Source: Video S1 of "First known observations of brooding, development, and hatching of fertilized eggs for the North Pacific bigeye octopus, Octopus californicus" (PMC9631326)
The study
An observational account of one clutch from a wild-caught female North Pacific bigeye octopus, a cold-water, deep-sea species. She laid about 200 eggs, singly but arranged in clumps, in a corner of an open tank with chilled flow-through seawater (8–10°C). The authors followed the eggs by eye and with photographs. There was no experimental treatment.

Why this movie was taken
It records live, intact eggs late in development. It is a single-panel, natural-colour close-up with no stain or fluorescent marker. Eggs hang by narrow chorion stalks. The paired dark round spots are embryo eyes; the paper describes yolk as white, mantle and arms as brownish-orange, and small pigment spots as chromatophores. The tank has water flow and aeration, and the framing differs between the first and last frames, so whole-egg or whole-image shifts may not come from embryos. Exact age, frame rate and real duration are not given; about half the frames are duplicates. No scale bar; eggs laid averaged 2.02 cm long and 0.79 cm wide.

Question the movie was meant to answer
What, if anything, can be seen of the embryos' behaviour and appearance through the egg cases at this stage?

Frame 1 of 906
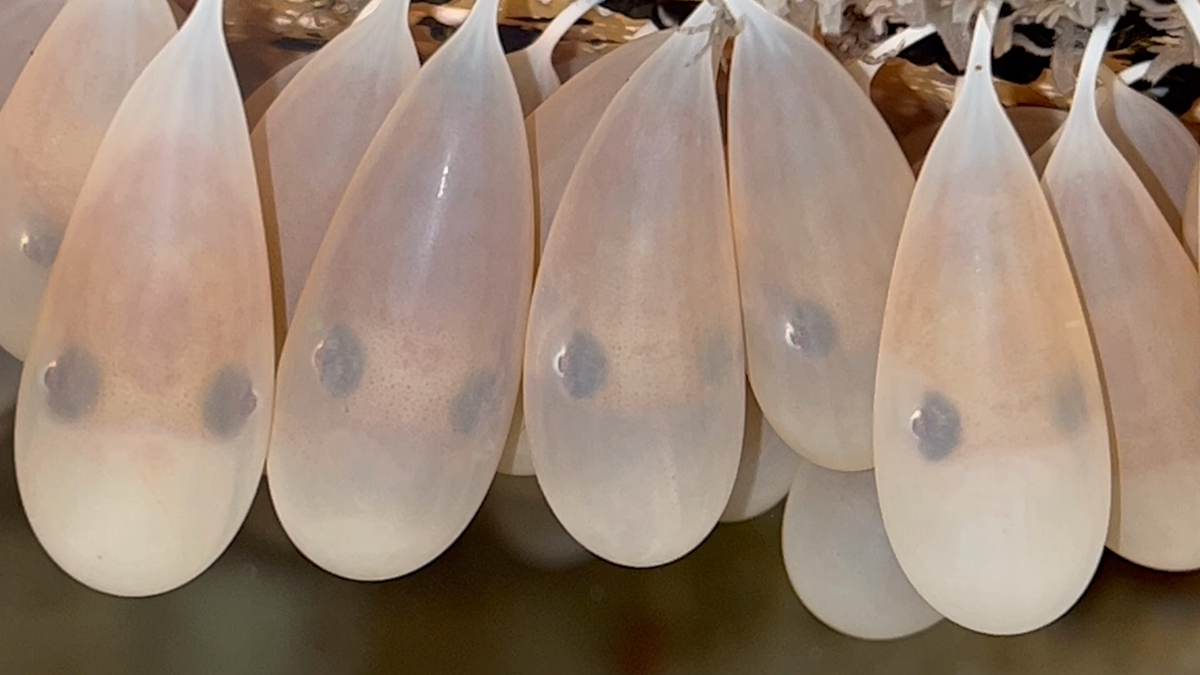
Each egg holds one octopus embryo, living on its own yolk inside a translucent chorion whose stalk anchors it to the substrate. Oxygen must cross that case from the chilled water. In Octopus vulgaris, peristaltic waves of the yolk-sac envelope drive the first circulation but cease once the heartbeat is established; mantle contractions become frequent later, about when chromatophores appear beside the eyes (PMC7164171). Nerves then control these pigment sacs, which radial muscles pull open. The filming is purely observational and asks how much activity shows through an intact case.

These embryos are well past organ formation. Their brownish-orange mantles fill the stalk end, and the large, darkly pigmented eyes sit toward the free end, with lenses apparently bulging outward. Fine dots on the head between the eyes are chromatophores, so if the same order holds here, yolk-sac waves may already have stopped. Pale yolk fills the free end of several eggs, so those embryos probably have substantial reserves left. A greyer zone below the eyes in neighbours, holding a rounded lobe in the second foreground egg from the left, could mean less yolk, another viewing angle, or arms lying over the yolk. In O. vulgaris, a mantle-to-stalk posture follows the first inversion and precedes a final turn before hatching, which may apply here. A single frame cannot show whether mantles, yolk sacs or chromatophores are active.

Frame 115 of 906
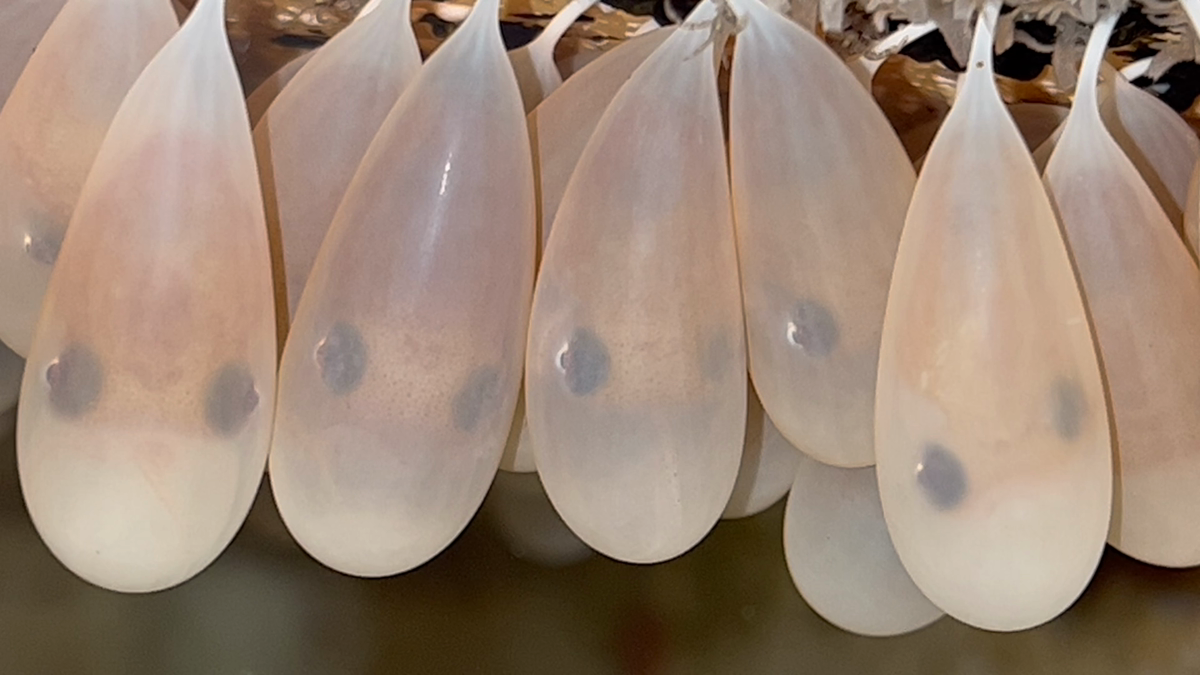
The embryo in the right-hand foreground egg makes a distinct movement of its own, evidence that its muscles can already shift the body inside the case. After holding still for most of the interval, it swings its nearer eye toward the free end while the farther eye stays almost in place, so the head tilts. The chorion and the neighbouring embryos barely move, which argues against water flow. The head's border with the yolk tilts too, as expected if the head presses into a soft yolk sac; yolk is being displaced, not visibly consumed.

The mantle changes shape with the push. Its rounded tip gives way to long streaks reaching farther into the stalk end, while a pale gap widens beside its lower edge next to the nearer eye. The mantle is probably narrowing and lengthening as wall muscle contracts, bracing against the stalk end while the head advances; twisting of the body would add to this. No repeated cycle is visible yet. The skin there also loses its brownish speckling. Chromatophores may be retracting as their radial muscles relax, but skin drawing away from the chorion could look similar.

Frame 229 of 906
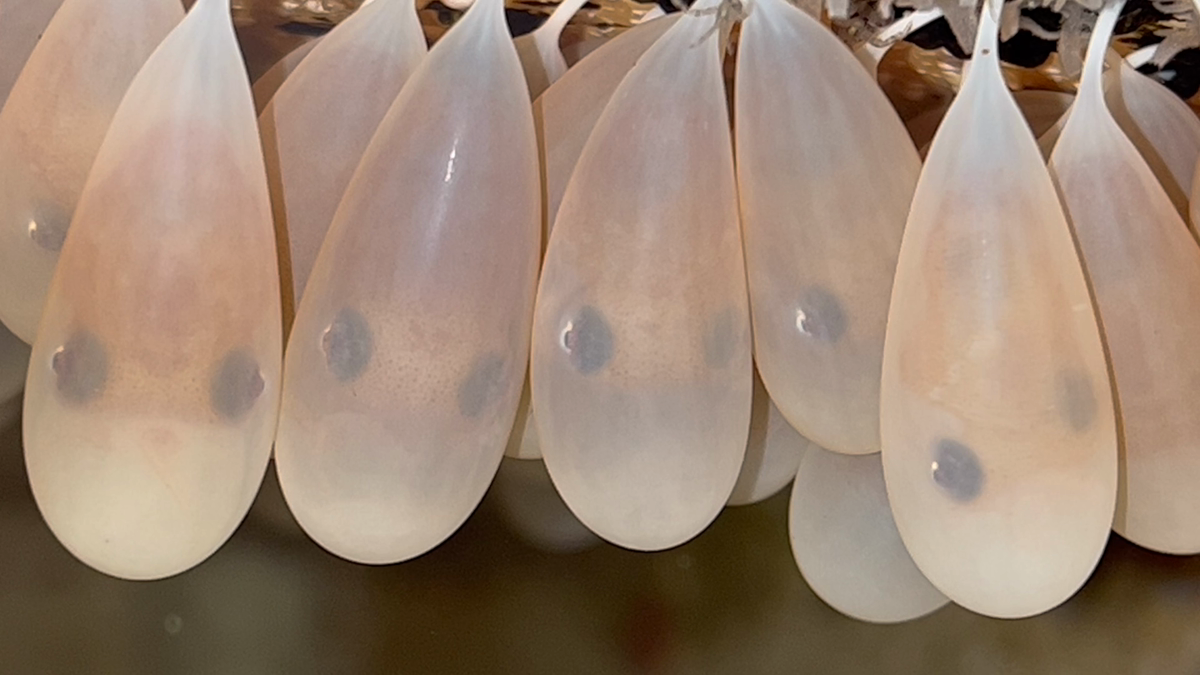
The right-hand foreground embryo pushes its head farther into the yolk in two thrusts, then gradually draws back, so its earlier tilt was the start of a longer, reversible movement. Its nearer eye continues toward the free end, slips back a little, advances again to its deepest point before mid-interval, then returns close to its starting level; the farther eye follows by a smaller amount. From rest to deepest point, the nearer eye has travelled roughly a seventh of the case's length.

The mantle stays drawn out into the stalk end through both thrusts. It then shortens, leaving a clear whitish space at the stalk while the head withdraws. Lengthening with the push and shortening with the release suggest that contracting mantle muscle drives the head into the yolk, with recovery perhaps helped by recoil of the displaced sac. Two thrusts are not evidence of regular ventilation.

The third foreground embryo from the left tilts slightly in the opposite sense: its nearer eye creeps stalkward inside its own case while the farther eye edges toward the free end. The first two keep their eyes nearly fixed. Head chromatophores show no clear change. On the leftmost embryo's yolk sac, a fine reddish line could be a vessel or a membrane fold; no pulsation is evident.

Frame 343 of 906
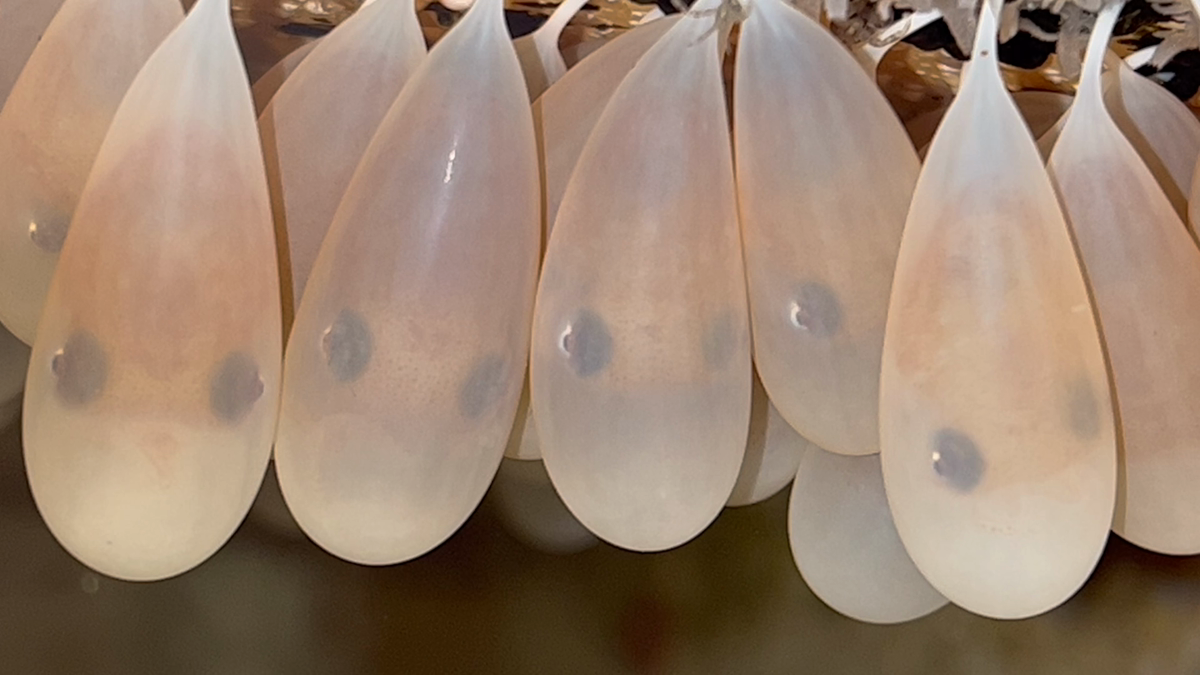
The right-hand foreground embryo is slowly easing out of its tilt, though it is not fully level. Its nearer eye creeps back toward the stalk, quickest at first, then settles. The farther eye moves slightly toward the free end, so the head rotates as well as withdraws. Its mantle keeps the shorter form it has just regained, leaving a whitish space at the stalk. Relaxing muscles and yolk-sac recoil could both contribute.

Early in this return, a speckled, brownish-orange flap with a clear lower edge, probably the mantle margin, shows again beside the pale area and then draws slightly stalkward. Mantle skin pressing back against the chorion would explain its deeper colour; chromatophore expansion remains possible. No ventilation rhythm appears.

The embryo just behind it makes a smaller movement inside its nearly still case. Its eye swings briefly sideways and returns, but also shifts stalkward and stays there, so the animal has settled into a slightly different position. On the leftmost foreground embryo, the pinkish patch below the head and the fine reddish line on the yolk sac keep their places; no regular pulsation can be made out.

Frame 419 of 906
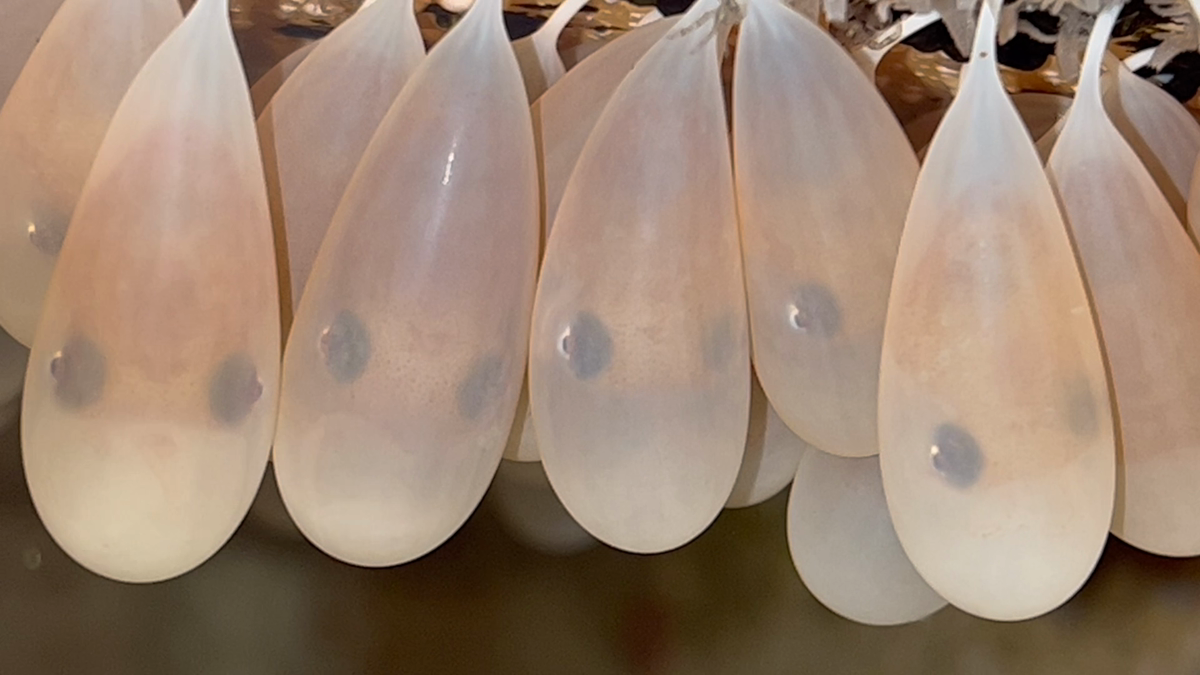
The right-hand foreground embryo has almost stopped moving: its nearer eye creeps only slightly farther stalkward and the head stays tilted. It therefore settles into an oblique posture instead of springing straight back to level. The mantle tip holds its place below the stalk end, so the animal is no longer stretching. Low muscle tone, or the snug fit between body, yolk and chorion, could hold it there; the pictures cannot separate these.

In the second foreground embryo from the left, the rounded lobe below the head remains, as it has since the start. Over the movie so far, its rim has crept slowly outward below the nearer eye, in one direction only, and by now lies close to the side of the case. Its eyes stay nearly fixed. A gradually shifting arm over the yolk, or slow resettling of the sac, would explain this better than the repeated waves that move early blood in other octopuses.

On the leftmost embryo, the pinkish patch stays in place without pulsing, and its eyes move only with the egg. The head's chromatophore dots show no convincing expansion or retraction.

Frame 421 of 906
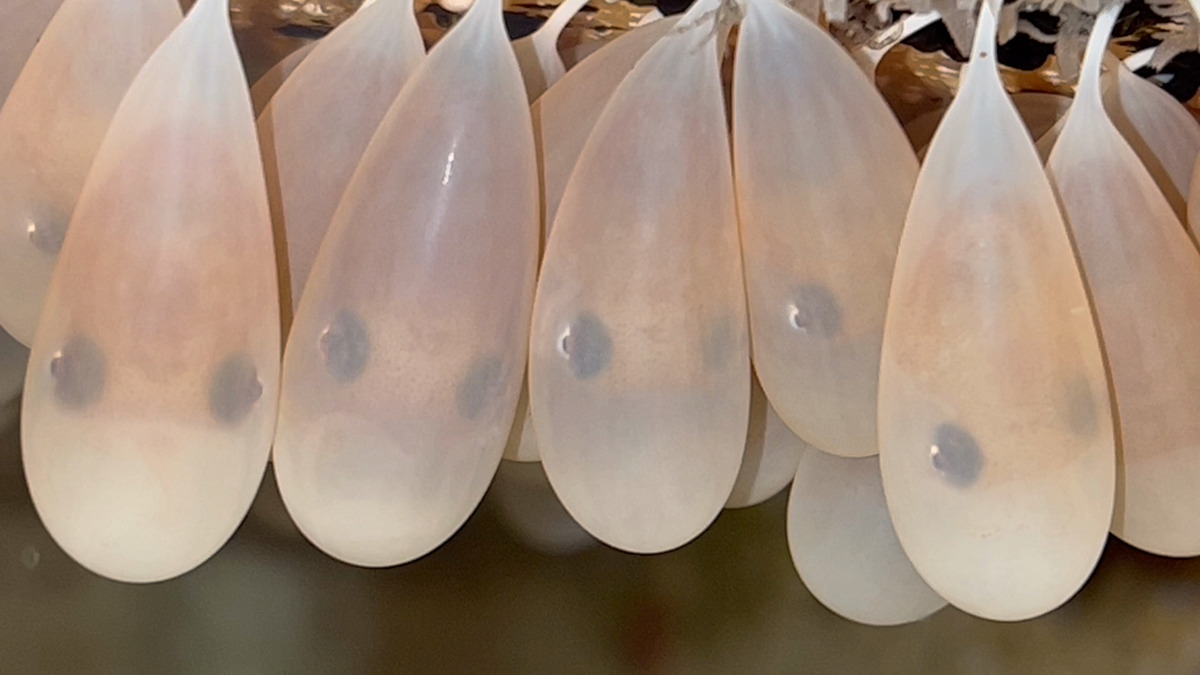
The embryos hold their postures over this very short interval. The right-hand foreground embryo stays oblique, with both eyes at the same level in its case, and the rounded lobe below the second embryo's head keeps its position. Two frames are too few to reveal a slow muscle contraction or a ventilation cycle, so this stillness says nothing about whether the animals are at rest.

The head chromatophores and the leftmost embryo's pinkish patch look fainter, but the whole scene, including the dark water behind the eggs, brightens and shifts in tint at the same instant. This is a camera exposure change, not pigment sacs retracting or blood leaving the tissue. Neural control could blanch one animal's skin quickly, but it would not lighten the surrounding water and every neighbour together. The same caution applies to how sharply the second embryo's lobe stands out: its outline is the same in both frames.

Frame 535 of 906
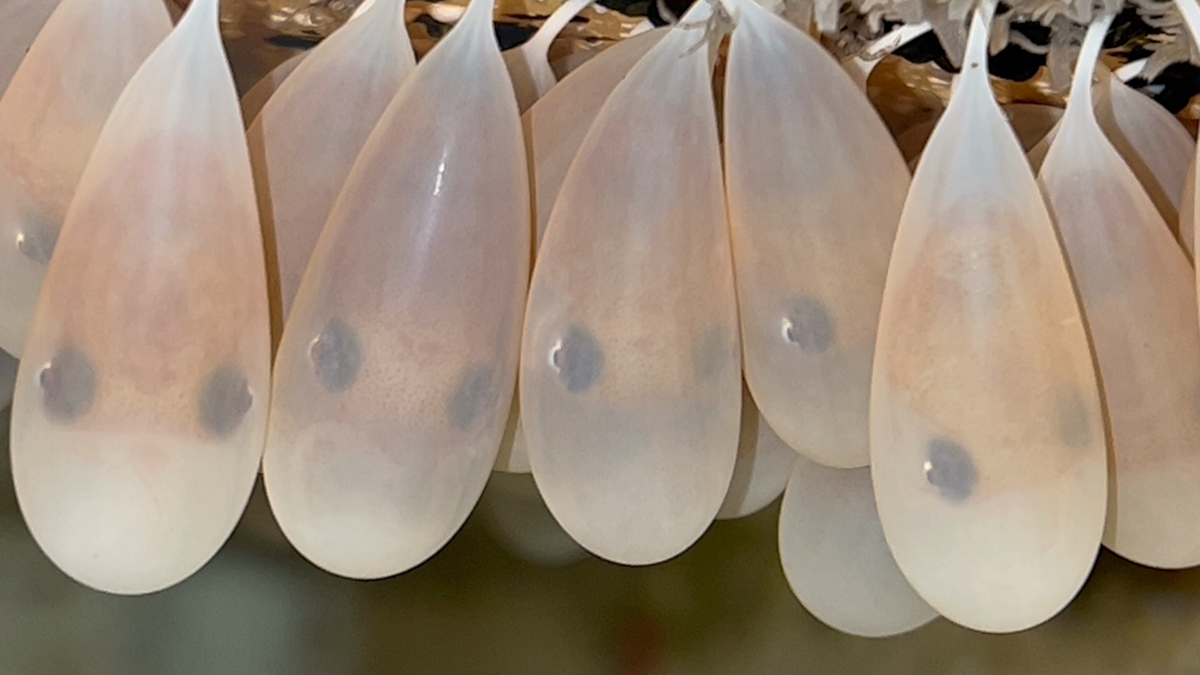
The embryos mostly hold their postures. The right-hand foreground embryo remains oblique, its nearer eye moving only as far as the egg does, and its mantle tip keeps its place below a clear whitish space at the stalk end. With no stretching or shortening of the mantle, this posture is stable and no ventilatory stroke accompanies it.

In the second foreground embryo from the left, the rounded lobe below the head persists throughout and neither flattens nor travels. Its edge stands out a little better as the scene's lighting and detail improve, and chromatophore dots on the same head grow crisper too, so this is not a contraction of the yolk-sac wall. Its nearer eye creeps very slightly stalkward within the case, a hint of a small head movement.

On the leftmost embryo, the pinkish patch and fine reddish line persist without pulsing. Pigment dots regain clarity in several eggs together, which again argues that the earlier fading was an imaging effect and not blanching.

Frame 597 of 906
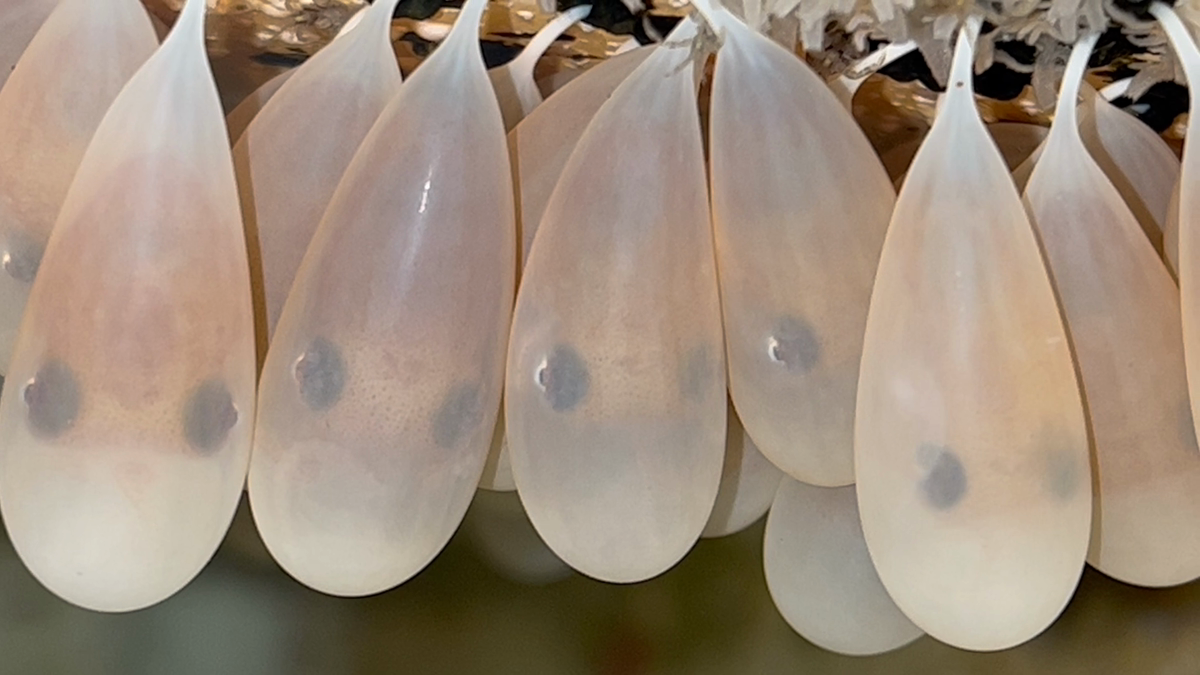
The right-hand foreground embryo ends its long oblique hold, stretches its mantle and brings its head nearly level. After a quiet first half, its speckled mantle skin fades and loses its clear lower edge, while the nearer eye shifts slightly stalkward and inward. The mantle tip then climbs into the whitish stalk end, and the body outline beside the nearer eye draws away from the case. The farther eye swings toward the free end, fastest late in the interval. These parts move relative to their own chorion, so this is movement by the embryo, not egg sway.

A mantle that narrows and lengthens as its wall muscles contract would both lift skin off the case and push the far side of the head into the yolk. Chromatophore retraction could add to the paling, but the whole mantle contour changes, which favours movement. A pale patch overlapping the edge of the nearer eye might be funnel or mantle-edge tissue. The same pairing of mantle stretch and head advance accompanied the first push. The oblique pose was therefore a temporary hold, and snug fit alone did not lock it in place.

The other foreground embryos keep their eyes nearly fixed, and the second one's lobe shows no wave.

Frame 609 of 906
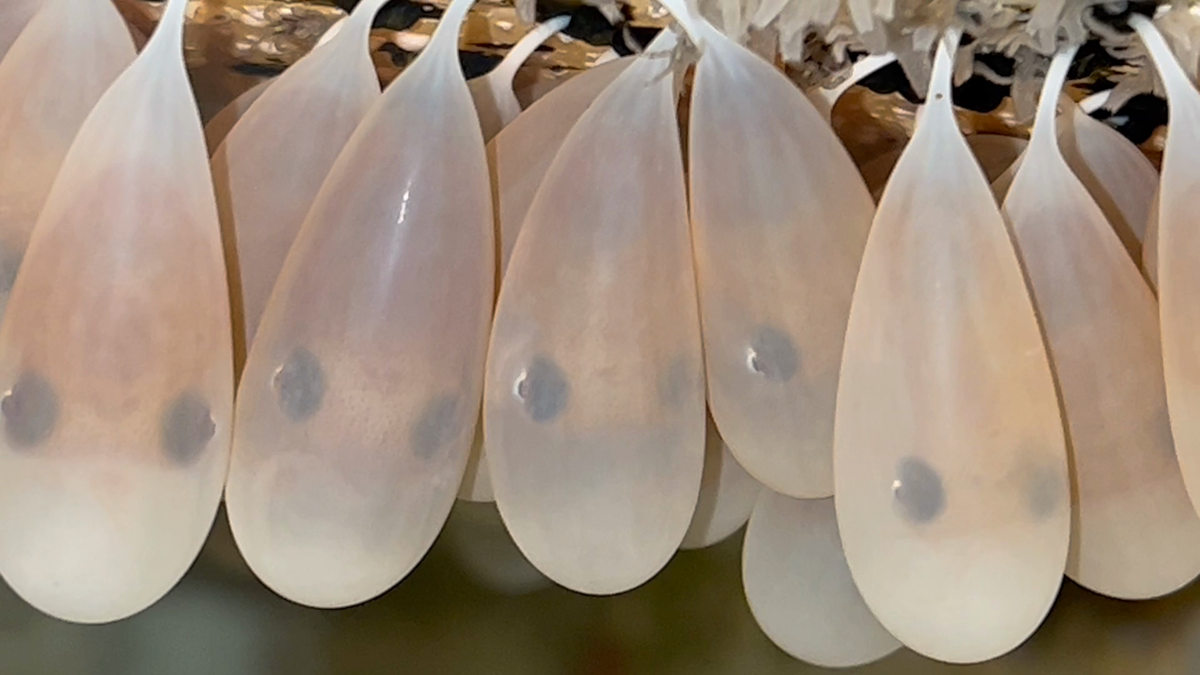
The right-hand foreground embryo finishes levelling its head while its mantle remains drawn out into the stalk end. The nearer eye keeps its place within the chorion, while the farther eye edges slightly more toward the free end, leaving the two almost level. The fast part of the turn is over, but the long, narrow mantle and the wide pale gap beside it show that its muscles are probably still contracted.

The pale patch beside the nearer eye fades early and does not return, while the lens bulge at that eye's outer edge becomes clear. Soft tissue, perhaps funnel or mantle edge, probably slid away or drew in as the body stretched. This fits one sustained mantle stroke; nothing within this short interval shows it repeating.

The other foreground embryos shift only with their eggs. Their head chromatophore dots soften together as the view begins to move across the clutch, so coordinated retraction cannot be inferred, and the second embryo's rounded lobe keeps its outline.

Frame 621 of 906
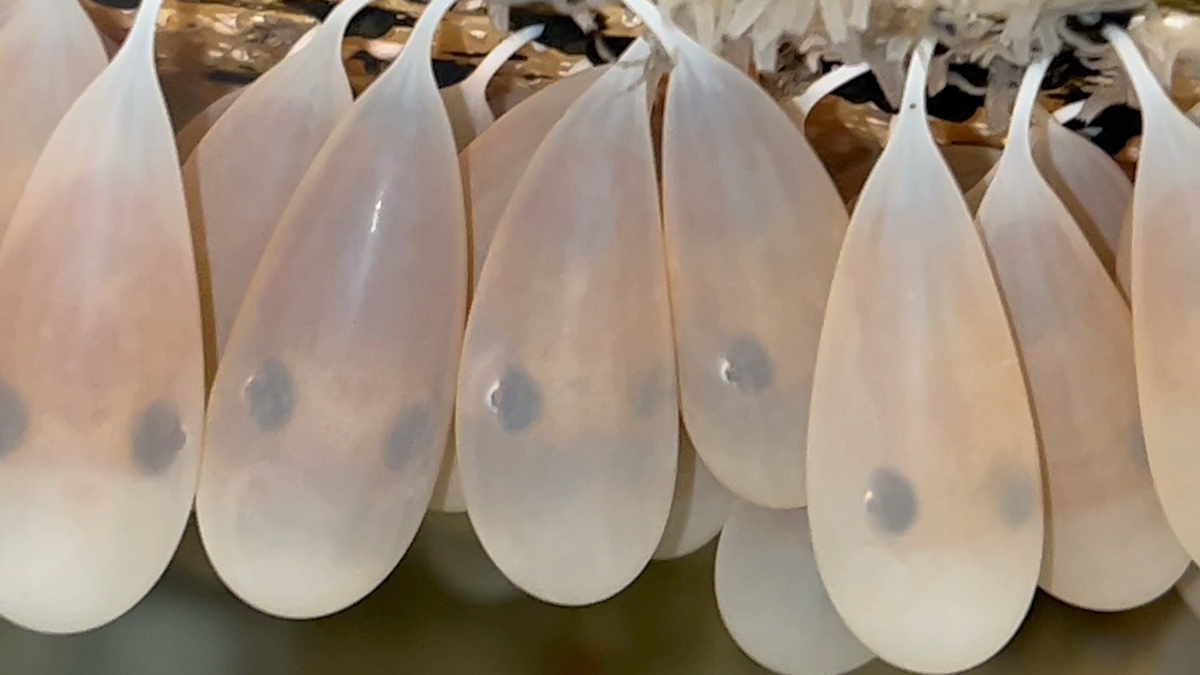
The right-hand foreground embryo holds its head near level while its mantle shortens. The mantle tip, which had reached far into the stalk end, draws back toward the head and leaves a whitish space behind it. Both eyes keep almost the same place within the chorion, so the mantle itself is changing length and the whole body is not sliding. Relaxing wall muscle, with the mantle widening again, would produce this; contraction of lengthwise fibres is another possibility.

The stalk-end border of its mantle becomes clearer as it withdraws. The embryo behind it sharpens too, so changing image detail adds to that clarity, but the tip's displacement from its own stalk is real. One stretch followed by one shortening begins to look like a stroke, though it is not yet a rhythm.

In the second foreground embryo, the rounded lobe below the head remains visible and unchanged, while its eyes stay fixed in the case.

